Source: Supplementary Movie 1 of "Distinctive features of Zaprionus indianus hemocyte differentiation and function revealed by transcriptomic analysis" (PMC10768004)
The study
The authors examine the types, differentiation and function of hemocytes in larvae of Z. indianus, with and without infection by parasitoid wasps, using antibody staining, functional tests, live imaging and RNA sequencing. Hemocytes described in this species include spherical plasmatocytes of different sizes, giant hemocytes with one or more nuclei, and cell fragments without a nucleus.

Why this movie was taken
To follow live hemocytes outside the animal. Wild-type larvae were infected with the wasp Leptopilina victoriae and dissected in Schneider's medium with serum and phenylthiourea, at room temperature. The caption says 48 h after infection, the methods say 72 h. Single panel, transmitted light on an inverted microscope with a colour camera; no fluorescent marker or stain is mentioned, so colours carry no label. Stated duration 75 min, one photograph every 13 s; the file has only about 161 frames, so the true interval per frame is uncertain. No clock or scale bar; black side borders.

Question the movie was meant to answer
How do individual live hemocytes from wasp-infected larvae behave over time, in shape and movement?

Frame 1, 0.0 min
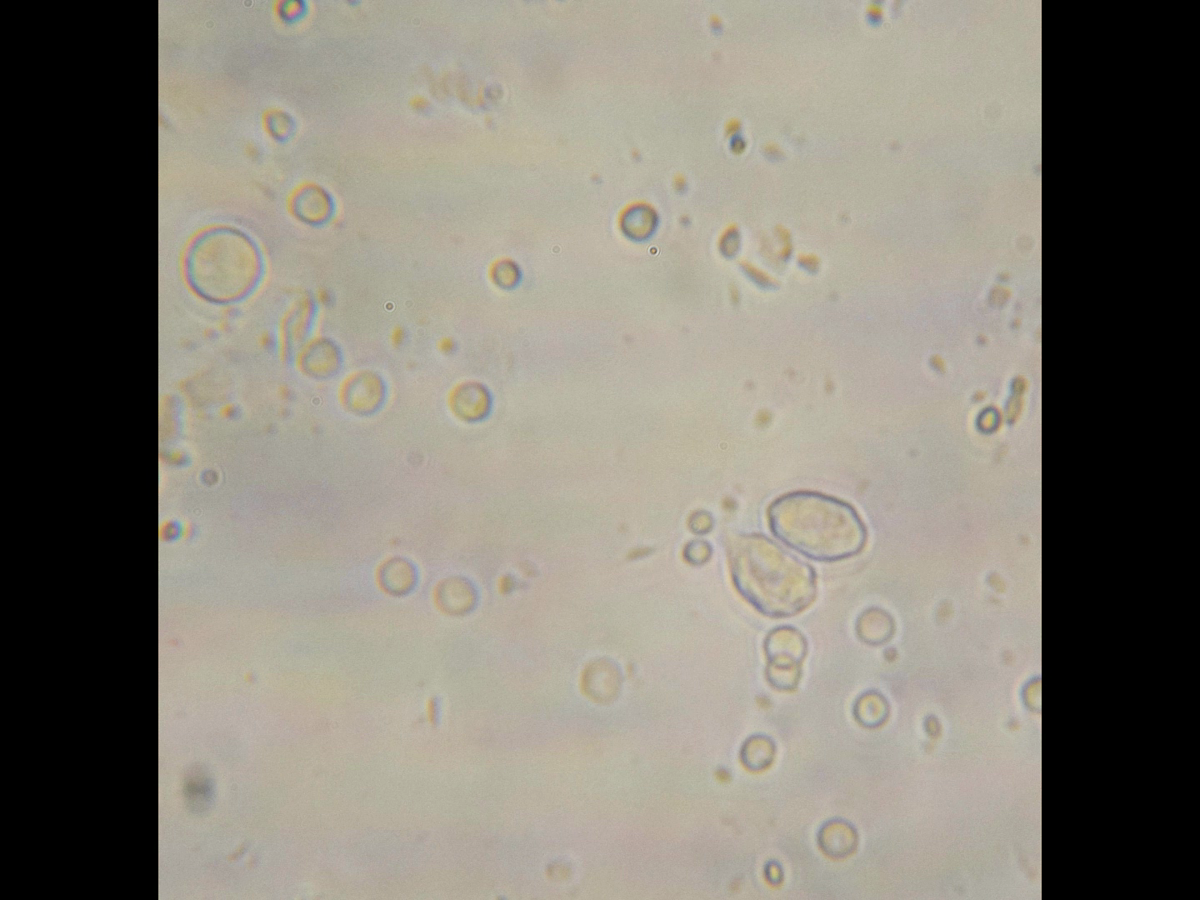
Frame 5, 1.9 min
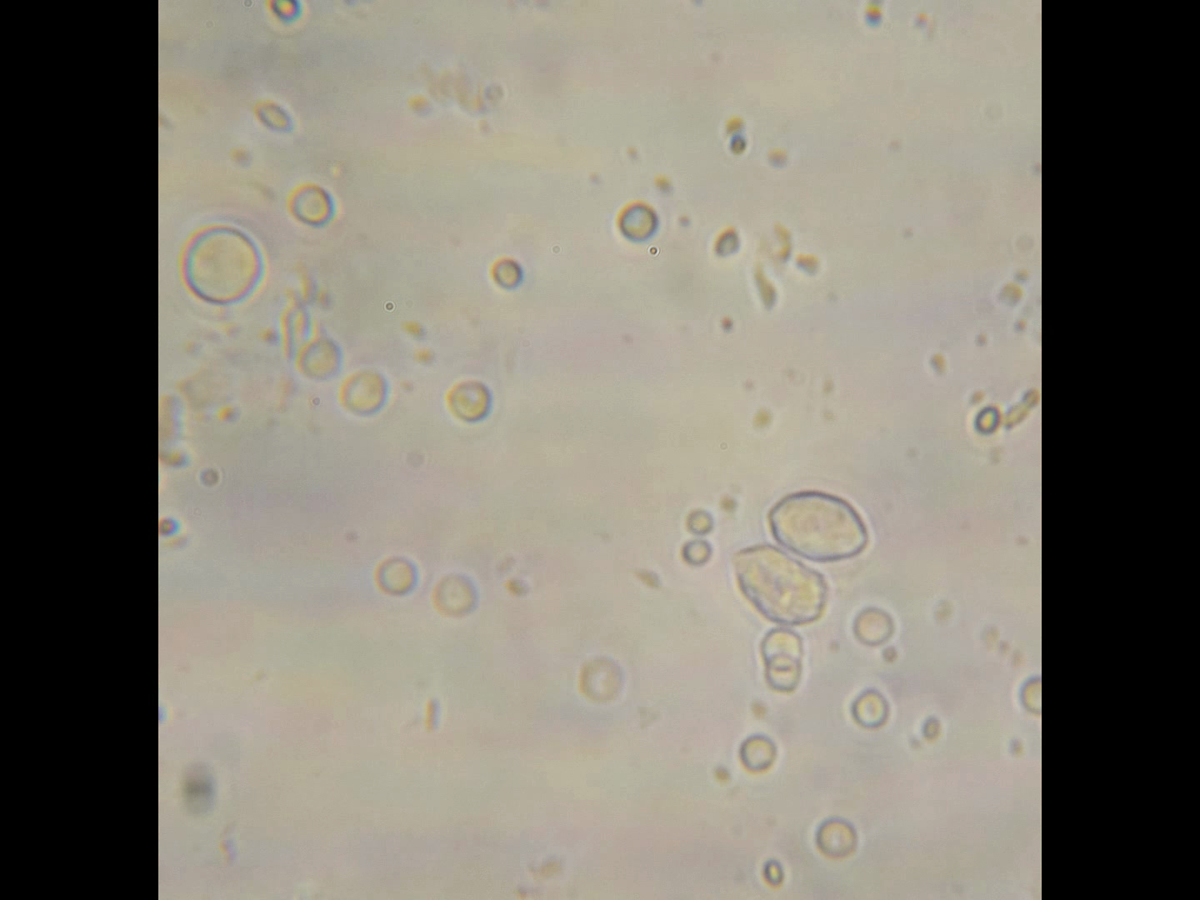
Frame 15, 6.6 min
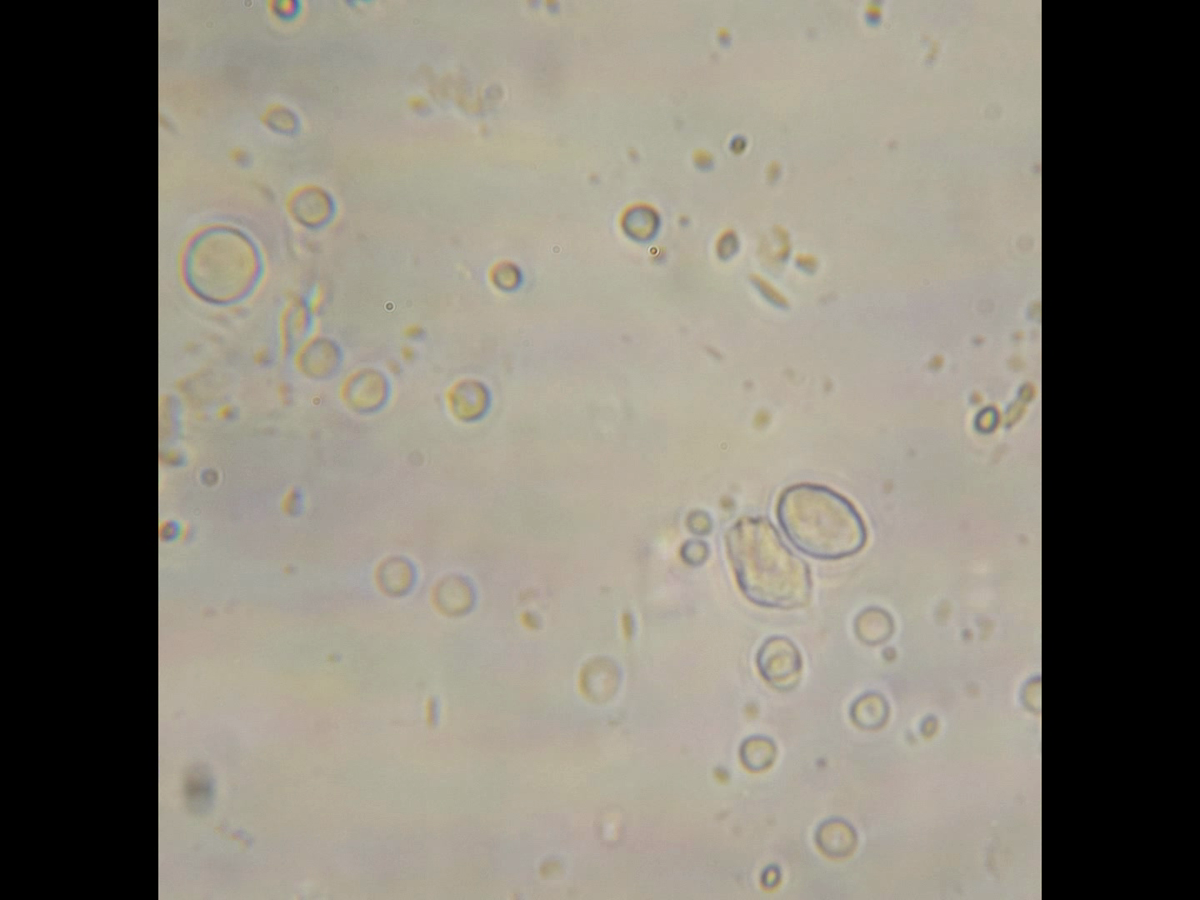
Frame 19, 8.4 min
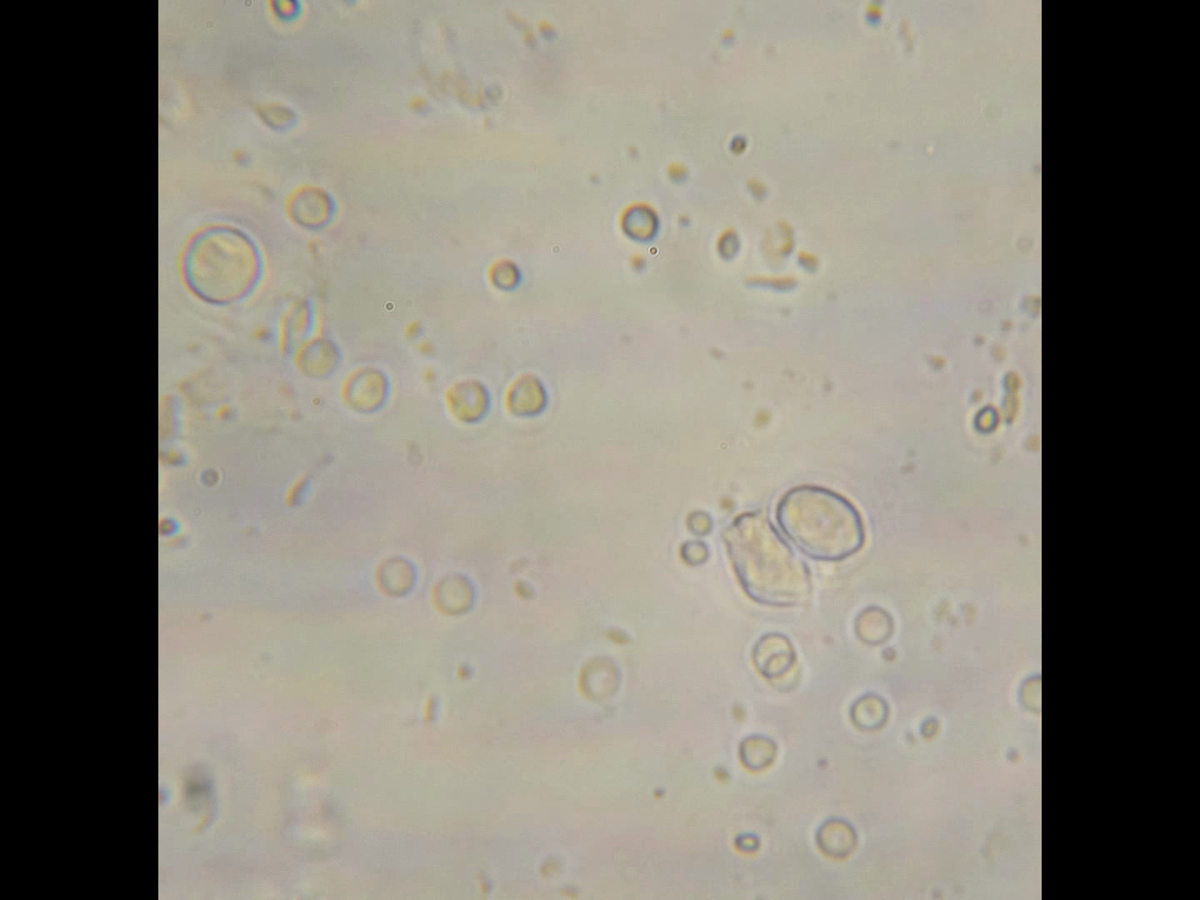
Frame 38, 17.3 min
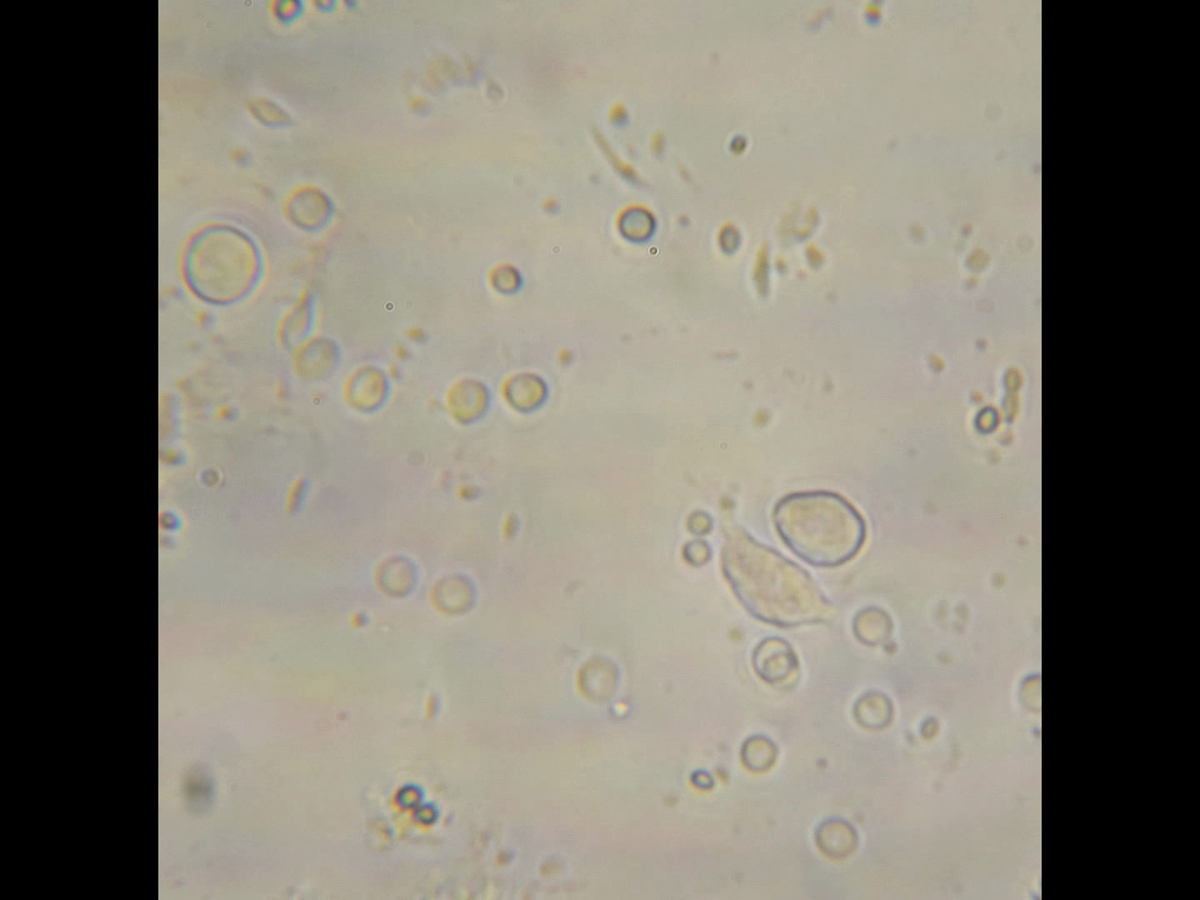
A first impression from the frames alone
A giant hemocyte changes live into a nematocyte-like filament. Frames: one cell, followable throughout, goes from a blocky ovoid to a two-tipped spindle (about 17 min), a crescent (30-40 min) and a slender jointed filament several times its starting length (60-75 min). Its thicker base stays near the starting place, and the similar-sized cell touching it stays compact. Known (literature cited in the summary): Z. indianus has nematocytes, large fusiform cells with long projections, usually treated as a separate class. Inference: at least some nematocyte-like shapes could be a state that a giant cell enters, not a fixed lineage. An ex vivo stress response or degeneration is also possible.

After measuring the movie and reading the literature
Large fly blood cell stretches into thread
In one movie, one of three large blood cells from a wasp-infected fly larva stretches in a dish from a blocky cell into a thread about seven times longer while the other two stay compact; the source paper already reports this as the point of the movie.

The wider claim, that nematocyte shape is a state giant cells enter, cannot be tested here: the movie has no nuclear, antigen or viability label and no uninfected control. What is seen is one event. Of three large cells in the field, one becomes a thread.

That event is real. The cell begins as an angular, granular body about 104 px long, becomes a two-pointed spindle, then a crescent round its neighbour, then a thin jointed thread. Guided tracing gives 151 px at frame 40, 285 at frame 70, 447 at frame 120 and 737 at frame 161, about seven-fold. The rise is not smooth: at frames 98-113 the arms fold back, one trace is incomplete, and some true shortening there cannot be excluded. The touching large cell never exceeds about 106 px. The third, round cell could not be segmented but looks unchanged at frames 1, 80 and 161. Drift is at most about 2.4 px at tested frames, and no frame repeats.

The cell looks alive: both arms re-point and lengthen to the end, which flow alone would not do (inference). Against a tidy reading, it is already angular with a flap in the first frames, a folded part of the upper arm turns into a fading, ragged lobe, and a loose particle appears nearby. Damage therefore stays possible. A smaller cell grows one tail only.

The best reading is active shape change of this one hemocyte into the elongated giant-hemocyte form. Differentiation from a large plasmatocyte cannot be told from re-extension of a giant cell that contracted at bleeding. Cause and mechanism are untested.

The source paper already says this. The caption is 'A large plasmatocyte differentiating into an elongated giant hemocyte', and Results and Discussion describe large spherical cells becoming elongated, vigorously moving cells, read as plasticity. It places nematocytes among giant hemocytes; Figure 4 shows compact intermediates carrying the giant-cell antigen and fixed stretched cells with one, two or more nuclei. The other main figures and Supplementary Figure 1 do not plot this movie. Separately, nematocytes of D. falleni and D. phalerata have been filmed extending and retracting spindles, and the fixed form is known in this species. What remains new is a length curve, a count of one in three, and the caution that the start cell was not spherical. Movie 2 is a fixed wound and cannot test repeatability.

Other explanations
These probabilities divide the same one event; (1) is a subset of the active-shape-change reading.
(1) A giant hemocyte or nematocyte contracted by bleeding re-extends. For: angular with a flap at frame 1; nematocytes extend and retract in Bozler 2017; most large plasmatocytes are 4G7-negative, 96.1% in Figure 4. Against: nothing decisive. About 35%.
(2) Ex vivo stress or degeneration. For: fading ragged side lobe and ragged lower end, cell in culture, 1 of 3 cells only. Against: both arms still re-point and lengthen to the last frame; 2 other large cells stay intact, although intact neighbours do not prove this cell healthy. About 15%.
(3) Passive stretching by flow or snagging. For: debris drifts. Against: arms extend in different directions and re-point repeatedly while resting cells stay put. About 3%.
(4) Two overlapping cells or a pre-existing thread. Against: continuous outline through frames 106-126 and no earlier thread there. About 2%.
(5) Drift or splice artefact: excluded by a check.

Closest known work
Nearest: PMC10768004 (opened): same movie, same event, nearly the same interpretation. It names the start cell 'most probably' a large plasmatocyte and I found no length measurement. Left as new: a length curve for one cell, the 1-of-3 count, and the note that the start cell is not spherical in frame 1; no new biology.
PMC5687758, Bozler 2017 (opened): live DIC of D. falleni/D. phalerata nematocytes extending and retracting spindles, and a type-I nematocyte forming a projection that pinches off; movement proposed to be microtubule dependent. Differs in species and in starting from a cell already called a nematocyte; leaves the origin of type I open.
PMC4479215, Kacsoh 2014 (opened): Z. indianus nematocytes as large fusiform mononuclear cells with actin along the projections; no live conversion in the passages read.
PMC11011451 (opened): D. willistoni hemocytes; cites elongated multiform cells and fragments in Z. indianus; no comparable movie in the passages read.
The 2015 multinucleated giant hemocyte paper and the source's reference 11 were not found by my searches and were not read.

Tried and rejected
Automatic colour/contrast segmentation of the thin arms was judged unreliable by eye; guided paths were used. Segmentation of the upper-left large cell failed, so only its appearance is reported; a check returned no output and was rerun as checks. Live shedding of an anucleate fragment: a particle and a side lobe were seen, but the lobe starts as the cell's own folded arm and the particle may be debris, so no claim is made. Second elongating cell: only a tailed teardrop. Movie 2 cannot be a control.

